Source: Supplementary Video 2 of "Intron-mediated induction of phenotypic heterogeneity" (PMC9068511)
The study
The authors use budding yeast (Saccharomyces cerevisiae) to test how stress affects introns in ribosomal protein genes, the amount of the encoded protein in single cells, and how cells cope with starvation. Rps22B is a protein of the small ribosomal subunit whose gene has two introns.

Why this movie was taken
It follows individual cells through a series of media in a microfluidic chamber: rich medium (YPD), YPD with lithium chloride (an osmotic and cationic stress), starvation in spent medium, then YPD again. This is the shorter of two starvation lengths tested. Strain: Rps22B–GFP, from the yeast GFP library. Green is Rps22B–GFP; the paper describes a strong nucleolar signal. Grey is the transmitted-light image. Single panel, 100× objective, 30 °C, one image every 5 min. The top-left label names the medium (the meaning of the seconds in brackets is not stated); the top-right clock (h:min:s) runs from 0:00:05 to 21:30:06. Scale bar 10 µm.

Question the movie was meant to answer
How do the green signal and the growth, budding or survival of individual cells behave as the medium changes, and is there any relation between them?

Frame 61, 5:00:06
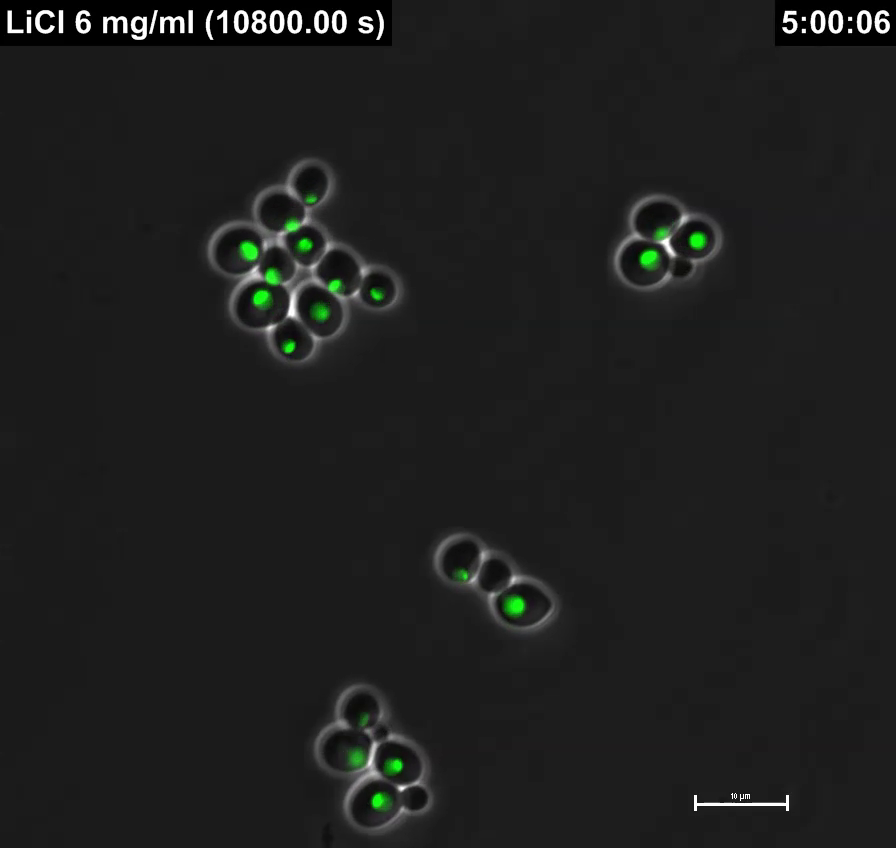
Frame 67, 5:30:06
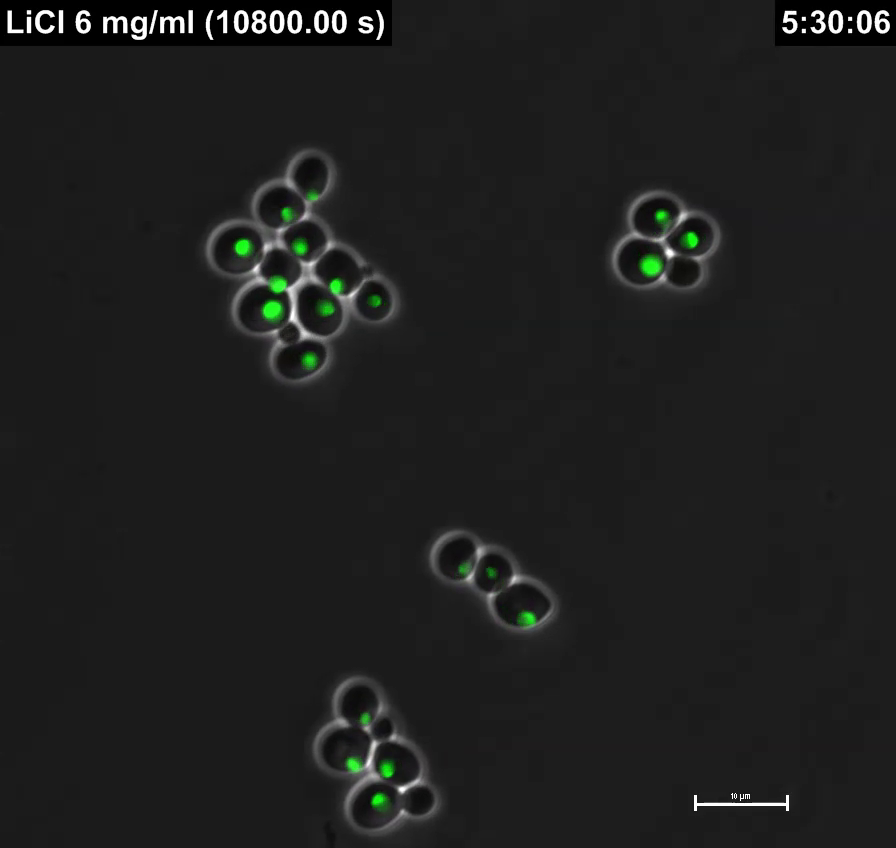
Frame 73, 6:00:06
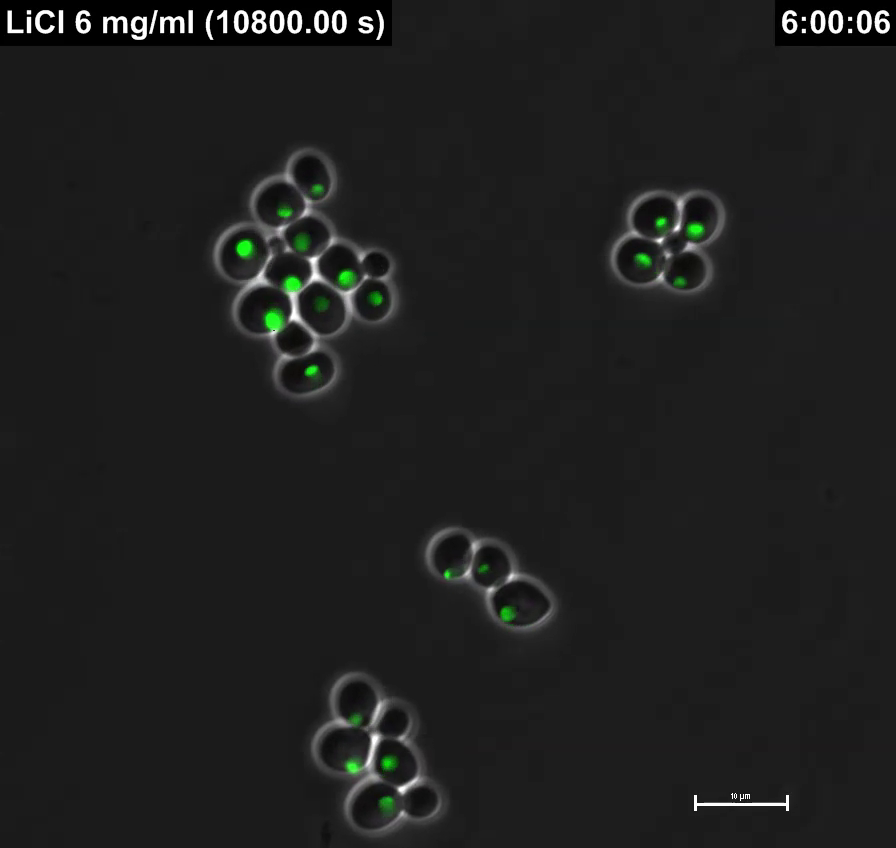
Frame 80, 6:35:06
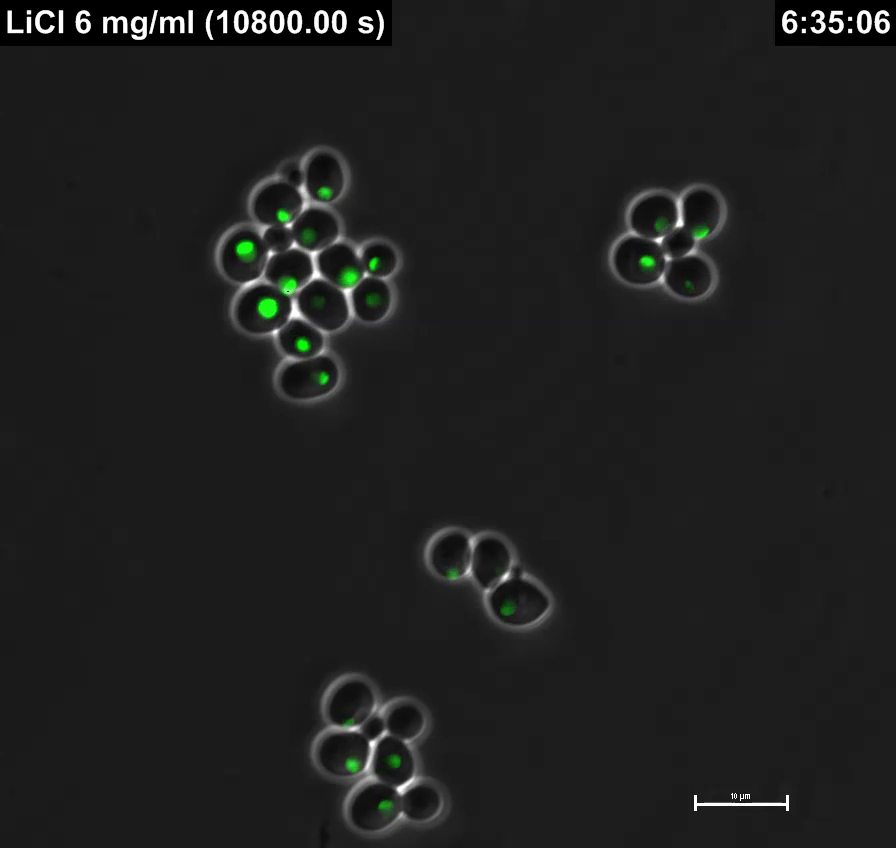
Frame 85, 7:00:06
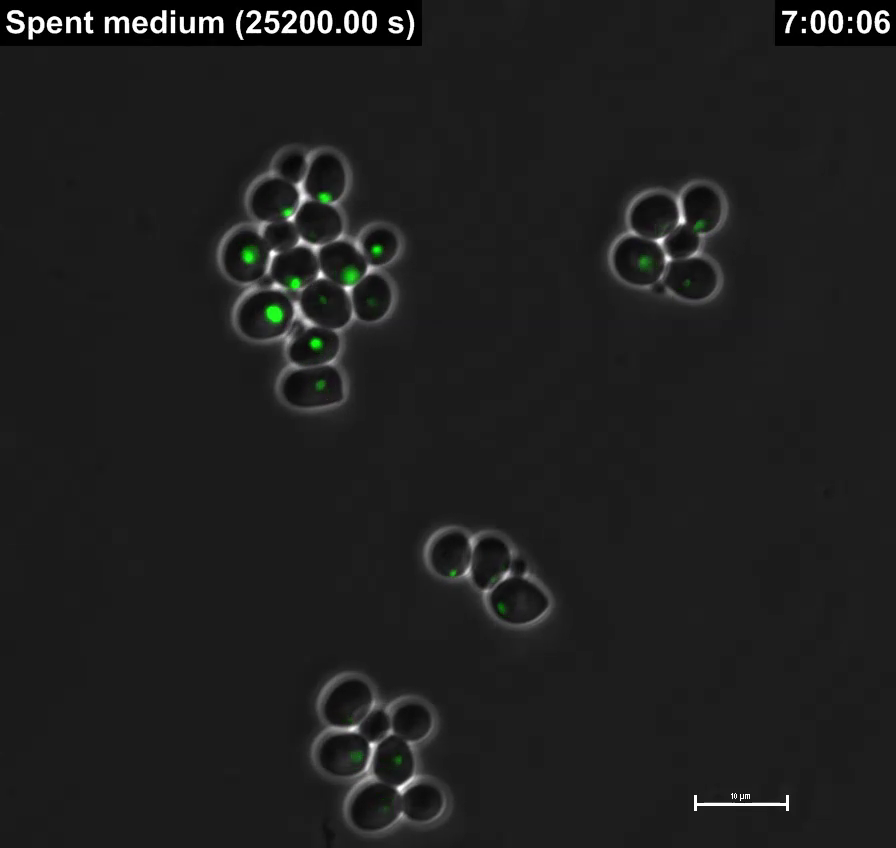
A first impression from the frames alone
Nucleolar Rps22B–GFP splits by lineage in lithium: three families fade while the pair's cluster stays or becomes brighter. Seen: from about 5:00 the isolated, tapered and lowest families dim while still budding. In the same field and medium, the pair's cluster keeps bright nucleoli and rebuilds them after division. Partitioning cannot lower a whole family's total, and a global exposure change should affect all families. Known: Rps22 represses RPS22B through its 5' UTR intron, a feedback that could amplify small differences. Inference: each lineage may inherit a high or low state of RPS22B expression or nucleolar retention. With so few founders this could be chance, and local focus could contribute.

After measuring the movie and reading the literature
Lithium dims Rps22B unevenly, within families too
In lithium some yeast cells lose their bright nucleolar Rps22B signal and others keep it; family totals differ, but 3 of the 5 founder lineages contain both kinds of cell, so strict inheritance is excluded and a weaker family bias remains untested.

What speaks against my reading comes first. The single-cell lineage test has little power (0.34 for an intraclass correlation of 0.25), the pair's nucleoli average twice the others at the end of lithium (post hoc p 0.024-0.031), and Video 1 shows a borderline family effect (about 0.25, p about 0.05). A weak family bias therefore stays open.

The observation is real. In lithium the pair's cluster keeps its total nucleolar Rps22B-GFP (266k units at frame 48, 346k at frame 84), while 3 of 3 other families fall to between a fifth and about a third of their peaks. Fading starts near 4:15 in the tapered and lowest families but only after 5:25 in the isolated one. Per cell area the pair also declines, from 14 to 10, against 2.5-4.6 in the rest.

The strict lineage reading fails. The 'pair' is two founders, and 3 of 5 founder lineages (both of these and the isolated one) end with high and low cells together: 4/5, 4/7 and 1/4 above 20k. The tapered (0/2) and lowest (0/4) families are uniformly low. In the bright cluster, 2 of 6 nucleoli followed through lithium fall to about a fifth, as in fading families. Lineage explains no more than random labels, in level at 8 of 8 times or in fold change (n=14, p=0.53). The lowest family was brightest at lithium onset and ended near the bottom.

Two of 3 other movies repeat uneven dimming: Video 1 (1 of 3 families rises, 2 fall) and, less cleanly, Video 4. In the intron-deleted Video 3, 0 of 2 families fade strongly, one field only. The founder is brightest in 5 of 5 lineages here, but Video 1 does not follow this rule.

Focus is not fully excluded. I withdraw spot narrowing as evidence, because clipping alone can produce it; touching bright and dim cells and undiminished phase sharpness remain.

The source paper already reports high and low cells in lithium, needing the 5' UTR intron and consistent with bistability, and prints this field as Fig. 3d. I found no kinship analysis in the parts read. Tsl1 is the known precedent for partly persistent states in yeast lineages.

Seen: unequal family totals, and mixed states in 3 of 5 lineages. Inferred: intron-dependent switching as cause, from the paper. Untested: bistability in these cells, total protein, and weak inheritance.

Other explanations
1. A high or low state inherited by lineage. Strict form excluded: 3 of 5 lineages are mixed. Weak bias: supported by Video 1 (p about 0.05, 3 families) and the post hoc pair contrast (p 0.024-0.031); against, null five-lineage tests, which are underpowered. About 0.3; can coexist with the best explanation.
2. Mother, size or age effect. Founder brightest in 5 of 5 lineages of movie 2 at frame 82, but not uniformly in Video 1: in the bottom-left family a later-born cell exceeds the founder (397 vs 361); in the right family the brightest cell was not clearly the founder (not traced). Founders are also largest. About 0.3 as a contributor.
3. Nucleolar release or slower ribosome making without loss of protein. Tapered grows least and fades, but lowest fades while growing x1.63. Needs total cell GFP or a nucleolar marker: not available. About 0.15.
4. Focus, exposure or bleaching. Same-field bright cells argue against exposure and bleaching; touching bright and dim cells argue against focus; not excluded without z-stacks. About 0.07 as main cause.

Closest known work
Nearest: PMC9068511 (opened), same movie; bimodal Rps22B in LiCl through the 5' UTR intron, possibly bistable. Left as new: only the live time course by family and the weak, unproven family bias.
PMC3348152 (opened, passages): Tsl1 level and growth state tend to persist within yeast lineages, can switch, and correlate with age; the general precedent, different protein.
PMC7732827 and PMC13232506 (opened, passages): RPS22B autoregulation more than 10-fold through its 5' UTR intron; population level, no lineage.
PMC3699475 (search abstract only): multi-generation tracking of switching at silent regions; different mechanism.

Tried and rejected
A check failed (missing module). Area in a check was unstable; replaced in a check. Video 1 boxes in a check cut through families; redone in checks. Spot narrowing as a focus test was withdrawn after the simulation in a check. An earlier claim that every family with enough cells is mixed was wrong: the lowest (0/4 high) and tapered (0/2) are uniformly low. Founder age as a general rule was rejected. Cells without a detectable nucleolus (mostly buds, including two in the lowest family) are left out of the variance tests, which may hide family difference. Track 9 briefly exchanged signal with a neighbour near frames 52-58. Pair-cluster lineage assignment was made by eye; one or two late buds could belong to the other founder.

